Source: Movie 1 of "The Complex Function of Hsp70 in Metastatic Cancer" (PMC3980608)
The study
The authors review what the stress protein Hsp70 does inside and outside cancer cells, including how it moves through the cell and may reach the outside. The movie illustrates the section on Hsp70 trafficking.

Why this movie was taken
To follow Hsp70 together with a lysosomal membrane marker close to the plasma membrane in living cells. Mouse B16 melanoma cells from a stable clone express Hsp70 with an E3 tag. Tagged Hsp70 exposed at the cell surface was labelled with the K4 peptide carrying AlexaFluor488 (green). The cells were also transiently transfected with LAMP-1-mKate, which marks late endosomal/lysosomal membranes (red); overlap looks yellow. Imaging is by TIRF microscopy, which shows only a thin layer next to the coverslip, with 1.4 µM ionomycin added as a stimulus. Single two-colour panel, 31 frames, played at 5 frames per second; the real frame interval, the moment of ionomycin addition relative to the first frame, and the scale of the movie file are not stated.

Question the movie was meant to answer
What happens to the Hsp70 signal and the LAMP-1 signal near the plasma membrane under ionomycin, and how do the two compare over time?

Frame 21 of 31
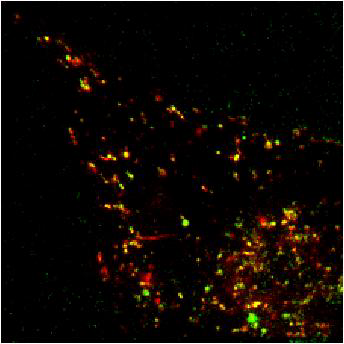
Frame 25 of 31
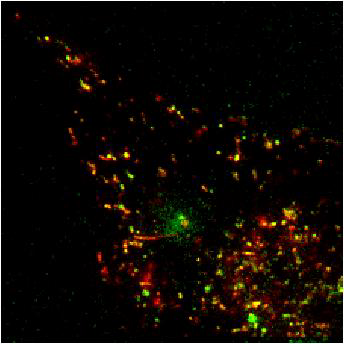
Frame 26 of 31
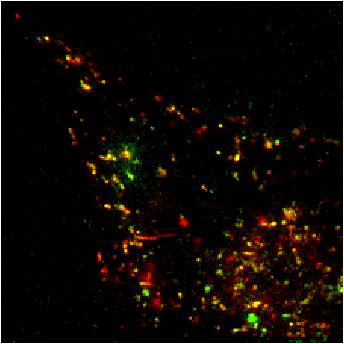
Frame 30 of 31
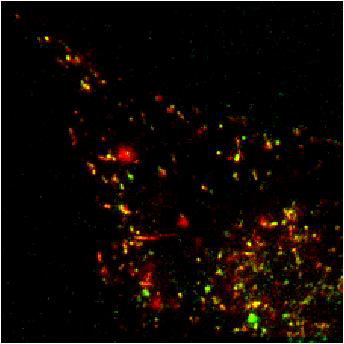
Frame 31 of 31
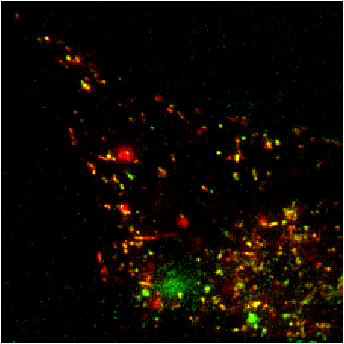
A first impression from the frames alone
One organelle loses almost all its Hsp70 in a single burst but keeps, and strengthens, a compact LAMP-1 body. Seen: the organelle is bright and Hsp70-rich through frame 24. A broad Hsp70 cloud surrounds it at frame 25. By frame 26 only a LAMP-1-dominated body remains, and it stays compact to frame 31. Known: calcium can make lysosomes fuse with the plasma membrane, and partial fusion can release lumenal cargo while retaining membrane proteins. Inference: labelled Hsp70, or peptide freed from it by lysosomal proteases, behaves as soluble lumenal cargo. Fast clearance argues against Hsp70 staying on the membrane, although Hsp70 is known to bind lipids. The lasting LAMP-1 gain is unexplained: it could be flattening, closer approach, or a pH or folding effect on mKate if its tag faces the lumen. Rupture into the cytosol is not excluded.

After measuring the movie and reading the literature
A lysosome empties Hsp70 but keeps its membrane marker
One lysosome in a melanoma cell loses nearly all of its labelled Hsp70 within two movie frames (about 0.2 s), while its membrane marker stays at the spot and brightens about 1.9-fold; the paper's own Figure 2 marks this event.

Tests that would decide the mechanism are absent: no quencher, rupture marker or medium assay accompanies the movie. What follows is what the pixels show for one organelle, with one partial repeat.

The observation holds. A bright Hsp70-rich organelle sits still for 24 frames, is wrapped in a green cloud in frame 25, and by frame 26 its main green spot has fallen from 225 to 11. LAMP-1 stays, and its summed signal rises about 1.9-fold by frame 31. Among 123 bright green spots it is the only one to lose this much; one other falls to 23%. Drift is zero and 62 red control spots have a median intensity ratio of 0.99.

Is it compact? Largely. A fit that allows for the faint neighbour widens from 2.28 to 3.64 pixels, but the long axis of the signal does not lengthen and its bright area levels off after frame 27. The body rounds out and fills in; clear outward spreading is not shown. My first draft gave spreading rates, and these are withdrawn.

Does it repeat? In two of four green bursts. The second organelle, one frame later, turns into a much larger LAMP-1 patch, its area above threshold growing from 40 to 194 pixels. The burst at frame 29 has no lost green spot beside it, which counts against a general rule, and the burst at frame 31 is in the last frame.

The best explanation is fusion of the lysosome with the plasma membrane, about 75% likely. The cloud and the rising LAMP-1 are seen; fusion itself is inferred. Resealing after a brief opening is a live alternative given the weak spreading, and rupture into the cell is not excluded. The movie cannot tell whole Hsp70 from freed dye peptide. The red gain could be flattening or closer approach in the TIRF field.

The paper already reports this. Figure 2 marks this organelle at 0 to 300 ms, and its legend describes shedding of soluble Hsp70 followed by spreading of LAMP-1; Figures 1 and 3 are schemes. Local retention of a lysosomal membrane protein after full release is also known, from mouse fibroblasts with CD63-GFP and dextran. What is left as new is a measurement of one event and its contrast with a second, clipped one. That is a lead, not a finding.

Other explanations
1. Transient fusion with the body resealed or held in place. For: body stays put, area levels off after f27, long axis unchanged. Against: the fitted width still rises 3.04 to 3.64 px from f27 to f31. It is a mode of fusion; about 30% of the fusion case, not excluded.
2. Rupture into the cytosol, about 15%. For: would also give a brief cloud and leave a LAMP-1 body. Against: does not by itself predict the red gain. No test available.
3. Red gain from flattening or closer approach in TIRF. Compatible with fusion; fits a rounding, filling-in body. Not separable from added surface membrane here.
4. Red gain from pH or folding of mKate. Needs a lumen-facing tag; orientation not given in the passages read. The continued slow rise argues weakly against a single pH step.
5. Colour crosstalk or display scaling. Losing green should not raise red; red control spots stay at a median 0.99. Low. Red pixels at or above 250 number at most 2 at this organelle.
6. Drift or bleaching: against, zero drift and stable controls.

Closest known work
Nearest for the event: PMC3980608 (source; passages and all figures opened): same organelle, same explanation.
Nearest for the mechanism: PMC439782 (passages opened): in wild-type mouse fibroblasts after ionophore, lysosomes that release all 70 kDa dextran keep CD63-GFP in puncta near the site; partial release delivers no membrane protein; without Syt VII it diffuses freely. Same: lumen empties, membrane marker stays local. Differs: cell, marker, cargo.
PMC3531874 (passages opened): B16 lysosomal route of Hsp70 to the surface; no single-fusion imaging in the passages returned.
PMC8920330 (passages opened): bulk HSP70 release and surface LAMP1 by flow cytometry.
Left as new: only the numbers for one event and its contrast with one other.

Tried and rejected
Withdrawn from the first draft: the spreading coefficients (0.08 and 0.24 um2/s). The first rests on one-Gaussian widths that the long-axis moment does not support; the second on fits whose baseline hit its limits. Also not claimed: the neighbour spot as release point (its flash, 62 to 185, is about its own signal plus cloud); dequenching from the 5.5x green gain (saturation, unknown display mapping); flow from the cloud offset (different in the two events); cloud diffusion (one frame).

